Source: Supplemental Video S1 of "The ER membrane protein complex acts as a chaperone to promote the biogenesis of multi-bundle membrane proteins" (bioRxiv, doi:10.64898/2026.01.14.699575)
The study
The authors ask what the ER membrane protein complex (EMC) does in the making of voltage-gated calcium channels. They express nanobodies (small single-domain antibodies) against EMC in human cells, including cardiomyocytes derived from induced pluripotent stem cells.

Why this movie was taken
It is the control for two movies with anti-EMC nanobodies. The cells carry lentivirus for a nanobody against maltose-binding protein (MBP), which does not target EMC. Virus was added on differentiation day 5 and live confocal imaging was done on days 9-10. Blue is cytosolic BFP made from the same vector as the nanobody, marking transduced cells. Green is the calcium indicator GCaMP6f, brighter when calcium rises. Single panel, both colours overlaid, 512 by 512 pixels, 319 frames. Scale bar 100 µm. No clock is printed and the frame interval is not given.

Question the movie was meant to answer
What does the calcium signal do over time and across the field in cardiomyocytes with the control nanobody?

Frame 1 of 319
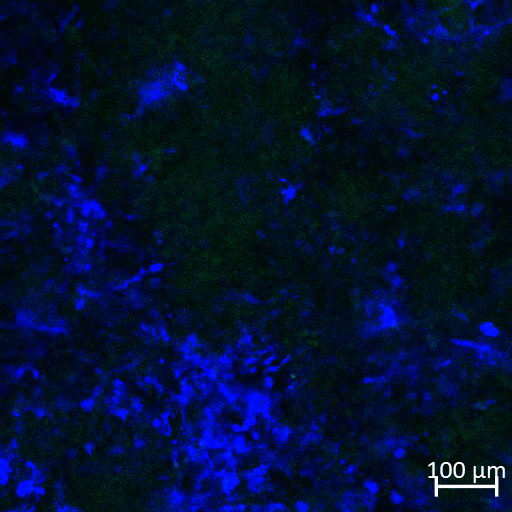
This is a sheet of young human cardiomyocytes, 9-10 days into differentiation, an age at which such cultures usually beat on their own. In cardiomyocytes generally, an action potential opens voltage-gated calcium channels, mainly L-type CaV1.2. The calcium that enters triggers further release from the sarcoplasmic reticulum through ryanodine receptors, although immature cells lean more heavily on the entry step. SERCA pumps and sodium-calcium exchange then clear the cytosol, and gap junctions pass the excitation from cell to cell. The EMC helps insert membrane proteins in the ER, and earlier structural work found it bound to a CaV1.2 assembly intermediate. The MBP nanobody should leave that route alone, so this movie tests what the cells do with channel production undisturbed.

At this moment the sheet appears to be at rest between beats: GCaMP6f is faint and diffuse nearly everywhere, with no bright cell group or wavefront, as expected when cytosolic calcium is low. One frame cannot exclude weak indicator expression or a quiescent culture; a later rise would settle that. BFP shows uneven transduction, with a dense cluster of strongly expressing cells, scattered elongated or rounded ones, and dim areas between. Any coordinated calcium rise would therefore involve cells with very different nanobody levels, and BFP alone does not identify which are cardiomyocytes.

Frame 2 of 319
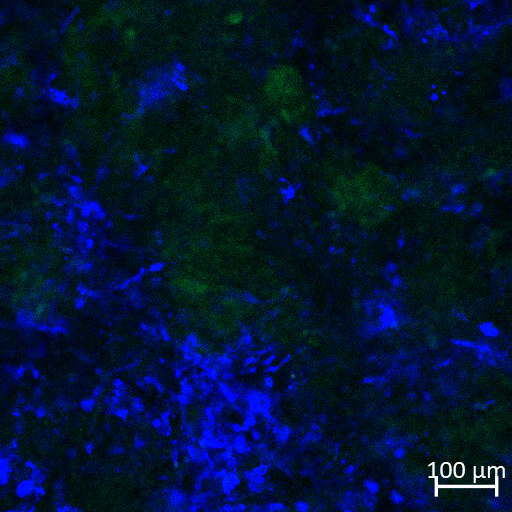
Cardiomyocytes in several separate parts of the sheet have begun to raise cytosolic calcium within a single frame interval. GCaMP6f has brightened in clusters above and to the right of the centre, in a band of elongated cells below it, and toward the left and upper edges, up to about half a millimetre apart. Such near-simultaneous onset fits an electrically shared beat: action potentials probably spread through gap junctions, opening calcium channels in each cell. In other stem-cell-derived cardiomyocyte sheets, excitation crosses this distance in milliseconds to tens of milliseconds, so one frame could hide the wavefront. Independent local firing remains possible until the clusters are seen to rise and fall together again.

The rise is still modest, probably an early upstroke, although a weak transient would look similar. The densest BFP cluster barely responds; it may contain few cardiomyocytes or little indicator, so its silence need not reflect the nanobody. The earlier resting interpretation is strengthened, since indicator-bearing cells can clearly brighten.

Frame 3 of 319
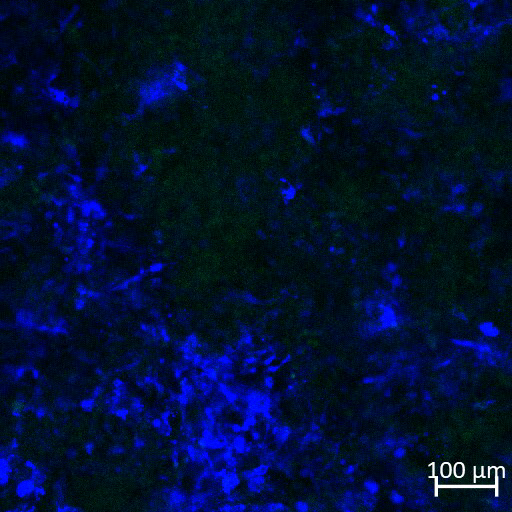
The cardiomyocytes have cleared the calcium rise within one frame interval. GCaMP6f has dimmed together in the clusters above and right of centre, in the elongated cells below it and toward the left edge, leaving only a faint haze. One small cell near the left edge, level with the dense BFP cluster, does the opposite: it was dark during the transient and is bright now, so it is out of step with the sheet and may be poorly coupled to it. BFP-marked cells stay almost in place between these two frames, so the drop is unlikely to be the tissue simply leaving focus. SERCA and sodium-calcium exchange are probably removing calcium as the membrane repolarises and calcium channels close, though the movie cannot separate their shares.

Distant clusters falling as well as rising together strengthens the case for a shared, electrically coupled beat, but one cycle does not prove it. The early-upstroke reading of the last frame now looks wrong: no brighter phase followed, so that frame probably caught a brief transient near its peak or already in decline. Sampling is therefore coarse relative to the transient, and true peak height or direction of spread may be missed.

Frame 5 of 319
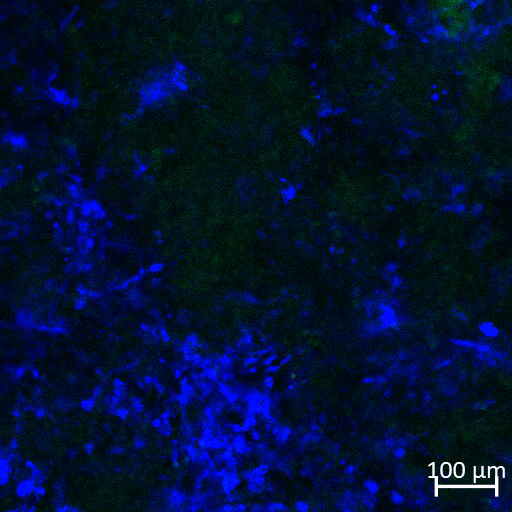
A second calcium transient has passed through the cardiomyocytes, and it reached regions that had stayed quiet in the first. GCaMP6f first rose in the lower right of the sheet and along its lower edge; those cells had dimmed by the current frame, when cells near the upper right corner and along the adjoining edge were brighter. This could be excitation travelling through gap junctions or separately paced groups. However, if the confocal scans top to bottom, one brief sheet-wide beat straddling two frames would give the same pattern, and I think that is likelier. The order therefore does not establish a direction of spread.

Repeated firing within a few frames supports spontaneous beating. The earlier note on the dense BFP cluster needs correcting: cells within and just beside its lower part did brighten, so at least some indicator-bearing cells there respond, although overlapping signals cannot prove that the same cells carry the nanobody.

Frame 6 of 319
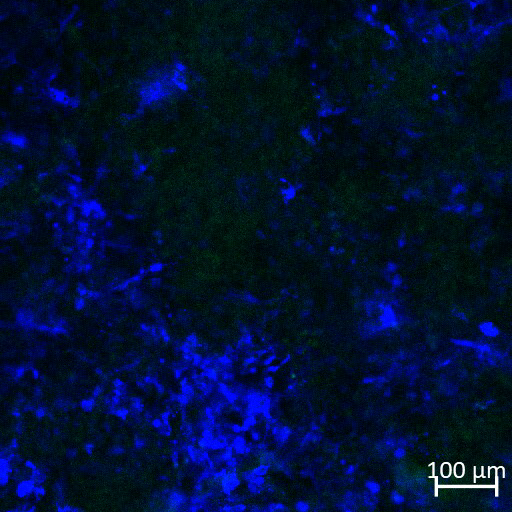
The cardiomyocytes near the upper right corner and along that edge have now cleared their calcium. GCaMP6f there has fallen to the faint haze seen elsewhere, while neighbouring BFP-marked cells stay in place, so the cells probably lost calcium rather than leaving focus. The second transient is therefore over across the upper sheet within about one frame, as the first was. Its brevity fits a beat that ends as calcium channels close and cytosolic calcium is removed, and argues against sustained calcium overload in these cells.

Some cells near the lower right corner, and perhaps at the lower edge of the dense BFP cluster, look slightly brighter. This may be the start of a third transient in the region that appeared first last time. A local pacemaker there is possible, but a beat starting late in a top-to-bottom scan would look the same. The rise is weak enough that it needs the next frame to confirm it.

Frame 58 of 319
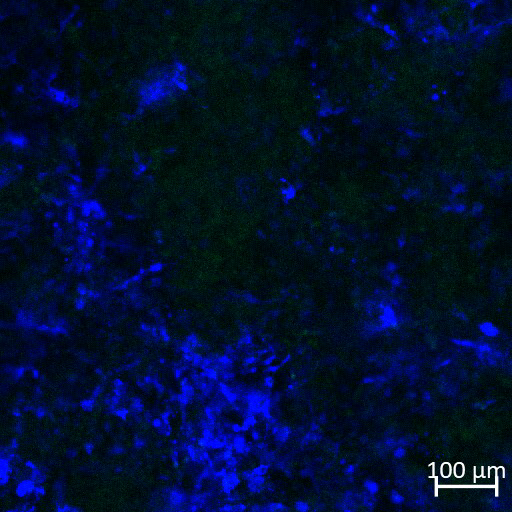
The cardiomyocytes are still beating after some fifty frames, each beat still ends in full recovery, and the beats move the tissue. BFP-marked cells near the right edge are pulled about 3-5 µm toward the lower left in frames such as 12 and 49, when GCaMP6f is high around them, and spring back as it fades. This is contraction following calcium's rise, presumably through troponin and myosin. Shortly before the current frame, GCaMP6f rose in the lower right and the lower dense BFP cluster, then near the upper right corner, then in the central and left clusters that fired in the first transient. All are now back to a faint haze, so calcium entry and clearance remain balanced.

Successive transients are mostly two to three frames apart, which suggests a steady pacemaker, although such sparse sampling cannot give a rate. Lower, upper and middle regions light up as separate bands, as expected if a slow scan catches different rows of one coupled beat. That does not cover everything: a faint lower-right rise came one frame before the central transient, yet the corner was dark when the central cells lit. Either onset differs locally, or scans are separated by gaps in which beats go unrecorded.

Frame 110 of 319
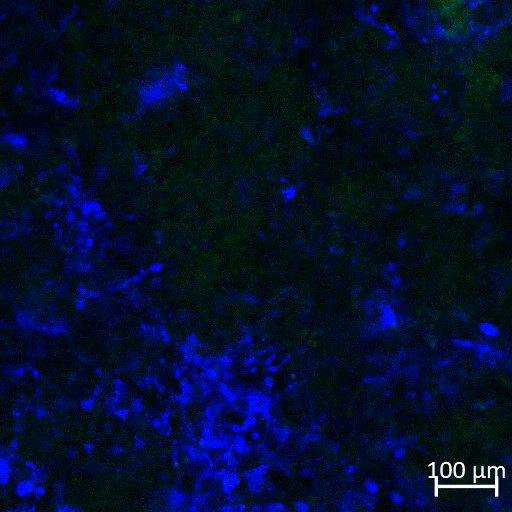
The cardiomyocytes are still cycling calcium, with no clear loss of response or build-up between beats. Just before this frame, GCaMP6f rose at the lower edge of the dense BFP cluster and in the lower right, then strongly in the central, upper and left clusters. After one near-quiet frame it rose across the lower sheet, and in the current frame those cells have cleared while the cells at the upper right corner, dark a moment ago, have newly lit to about three quarters of their usual peak. A beat that began in the lower rows late in one scan, and was still under way when the next scan reached the top, would give this order; later activation of the corner may add to it.

The elongated cells below centre fired with the upper clusters in one transient and, along their lower margin, with the lower-right cells in the next. Such shifting partners weaken the idea of fixed, alternating groups and favour a coupled beat caught at different scan rows. Gap junctions probably provide that coupling. Continued recovery suggests calcium channels remain available for each beat, as expected with the non-targeting nanobody, although channel abundance is not measured here.

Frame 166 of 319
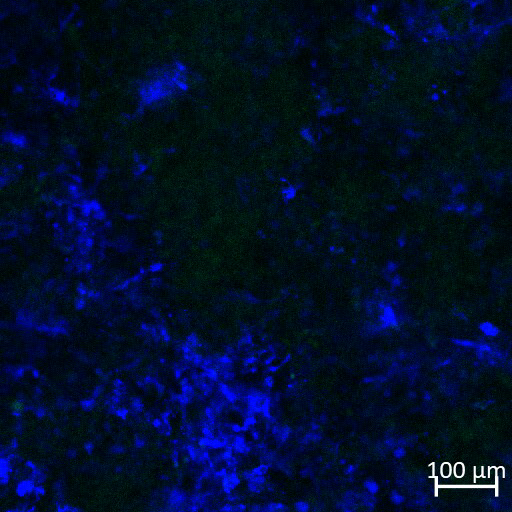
The cardiomyocytes are still beating, and the sheet is now back near rest. GCaMP6f first rose in the lower right and lower dense BFP cluster, then in the upper right. The lower cells fired again two frames after their first rise, followed by a strong transient in the central, upper and left clusters that cleared within one frame. The same groups respond and recover as in the earlier notes, so channel opening and calcium removal still appear matched, with no obvious rundown.

My scan-row explanation now looks incomplete: upper-right and upper-central cells share scan rows, yet brightened in different frames. Scan timing alone cannot produce that. Conduction delay, different transient durations or partly independent pacing could, and gap-junction coupling is probably uneven around non-muscle cells or weakly coupled regions. The coarse sampling cannot choose between these, so a single synchronous beat is less secure than I suggested.

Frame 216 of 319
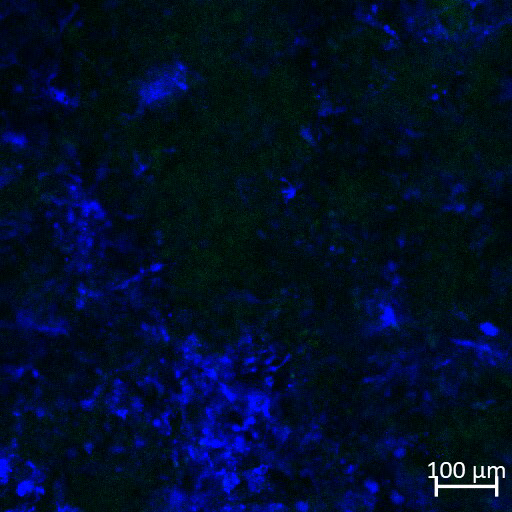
The cardiomyocytes keep producing brief calcium transients and recovering fully, with no clear rundown or calcium build-up since the last note. GCaMP6f rose faintly at the lower right, then near the upper right corner in the next frame. After a near-quiet frame, the central, left, right-hand and lower-right clusters all brightened together while BFP-marked cells near the right edge were pulled about 4 µm, then calcium fell back within one frame to today's faint haze, with a trace left at the upper right corner.

The lower-right cells, which often lit in a different frame from the central ones, shared this transient, which argues against fixed alternating groups. The sequence from lower or middle rows to upper right again fits beats straddling two scans. The corner still lags for its own reasons: in several beats since the last note, a small cell at the upper edge was fully lit on the same scan rows while the corner was still dark. Slow calcium decay cannot produce a late start, so delayed conduction or local pacing is likelier there. The small cell near the left edge also brightened on its own in frames 209, 211 and 214, between the sheet's beats. Probably one gap-junction-coupled rhythm drives most of the sheet, with a late corner and at least one loosely coupled cell.

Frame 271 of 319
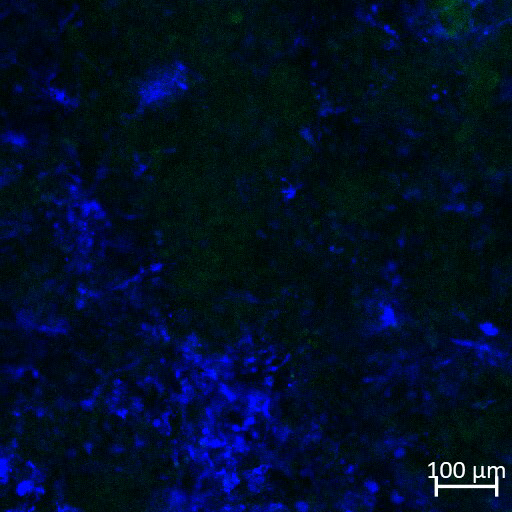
The cardiomyocytes continue to produce brief, fully recovering calcium transients, with no lasting change in strength or resting level since the last note. GCaMP6f rose in the central, upper, left and right-hand clusters, then cleared within one frame. Two frames after that rise, it appeared in the lower right and lower dense BFP cluster, and the upper right corner followed as the lower cells recovered.

If these last two signals are one beat straddling two scans, a regular pacemaker firing about every two and a half frames would make middle and lower-then-upper regions seem to alternate. A small cell at the upper edge and cells along the upper right edge brightened in both transients, further weakening the idea of separate alternating groups. The corner cluster, however, missed the first transient while the small cell on similar scan rows lit, so some conduction delay or local difference probably remains there. Sustained cycling suggests functional calcium entry with the control nanobody, without measuring channel number.

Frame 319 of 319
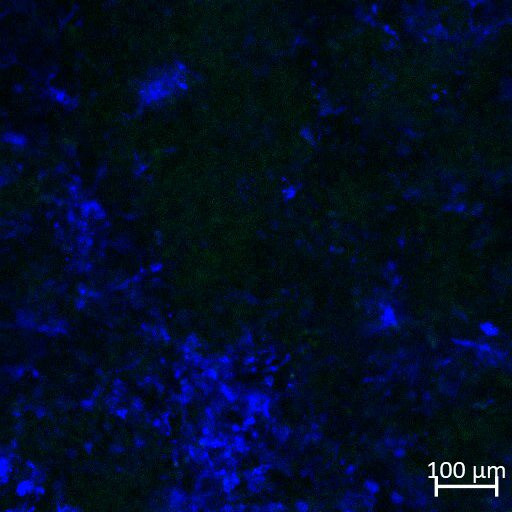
The cardiomyocytes are still beating at the end of the recording and have again returned to a low-calcium state. GCaMP6f rose strongly in the central, left, right-hand and lower-right clusters and fell within one frame, leaving a trace at the upper right corner. Three frames after that rise, the upper-edge cell, upper-central cells and right-edge cells brightened, with only a weak signal in the central and left clusters, and all cleared by this frame.

The weak central signal is probably the decaying tail of one beat, reached by the scan after the upper rows, rather than rundown. True beat-to-beat variation in calcium release remains possible, and the scan does not fully explain the corner cluster's different timing.

With the control nanobody, then, calcium rises briefly and repeatedly across much of the sheet, with no obvious rundown or build-up. Shared pacing through gap junctions is likely, and calcium channels probably remain functional, but this movie cannot establish beat rate, conduction direction or channel abundance.

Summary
In these young cardiomyocytes, action potentials probably open voltage-gated calcium channels. The entering calcium triggers some store release, and SERCA and sodium-calcium exchange then clear the cytosol. GCaMP6f reports the result: a faint resting signal in frame 1, a rise in widely separated clusters in frame 2 and recovery by frame 3. A second transient reached the lower sheet and then the upper right corner by frame 5, clearing by frame 6. Similar transients recurred to the end, most regularly about once per two and a half frames, and nearly every responding region shares that periodicity. Resting and peak signals decline together by roughly a tenth while BFP also fades, so this is probably bleaching rather than rundown. The calcium drives contraction: BFP-marked cells near the right edge are pulled about 3-5 µm with local transients and spring back (frames 12, 49, 215), while many other areas barely move. Gap junctions probably coordinate much of the sheet, but each transient lasts only about one frame, which hides its true course.

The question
This movie answers the question mostly. Over time, calcium rises briefly and repeatedly and returns to baseline from beginning to end, as frames 1-3 and the kymograph show most clearly. Across the field, clusters about half a millimetre apart share one rhythm. The apparent alternation of lower, middle and upper bands is largely the top-to-bottom scan catching each beat at a different row, because onset edges often fall at similar rows across separate clusters (frames 109, 215). Some consecutive frames both show fresh onsets (6-7, 56-57), so gaps between scans may hide beats. The true beat rate, the amplitude and the overall direction of spread therefore remain unknown. Channel function is inferred. The two anti-EMC movies, examined the same way, show neither a shared rhythm nor beat-like movement, but one field each does not give the size of the effect.

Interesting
1. Upper right corner cells start late, not just fade late: a small upper-edge cell on the same scan rows is often fully lit while the corner is dark (frames 2, 52, 268), and the reverse is rare. Delayed conduction through weakly coupled cells is likeliest; a local pacemaker following the rhythm is possible. I am confident of the lag and unsure of its cause. Fast voltage and calcium mapping, with gap-junction block, could distinguish these.

2. One small cell near the left edge keeps its own timing, firing between the sheet's beats (frames 3, 11, 209, 211). Its firing is still not random relative to the beat, so it may be weakly coupled, or an irregular cell partly entrained by its neighbours. I am confident that it is out of step. Dye transfer or paired voltage recording would test its coupling.

3. The densest BFP cluster responds weakly, mainly at its lower part, and across the field the areas brightest in BFP contain the fewest responding areas. They may be rich in non-muscle cells or poor in indicator; high nanobody expression harming the cells is also possible. I am moderately sure of the pattern, though overlapping signals limit it. Troponin T and GCaMP staining, single-cell comparison of BFP with transient size, and a BFP-only virus would test these.

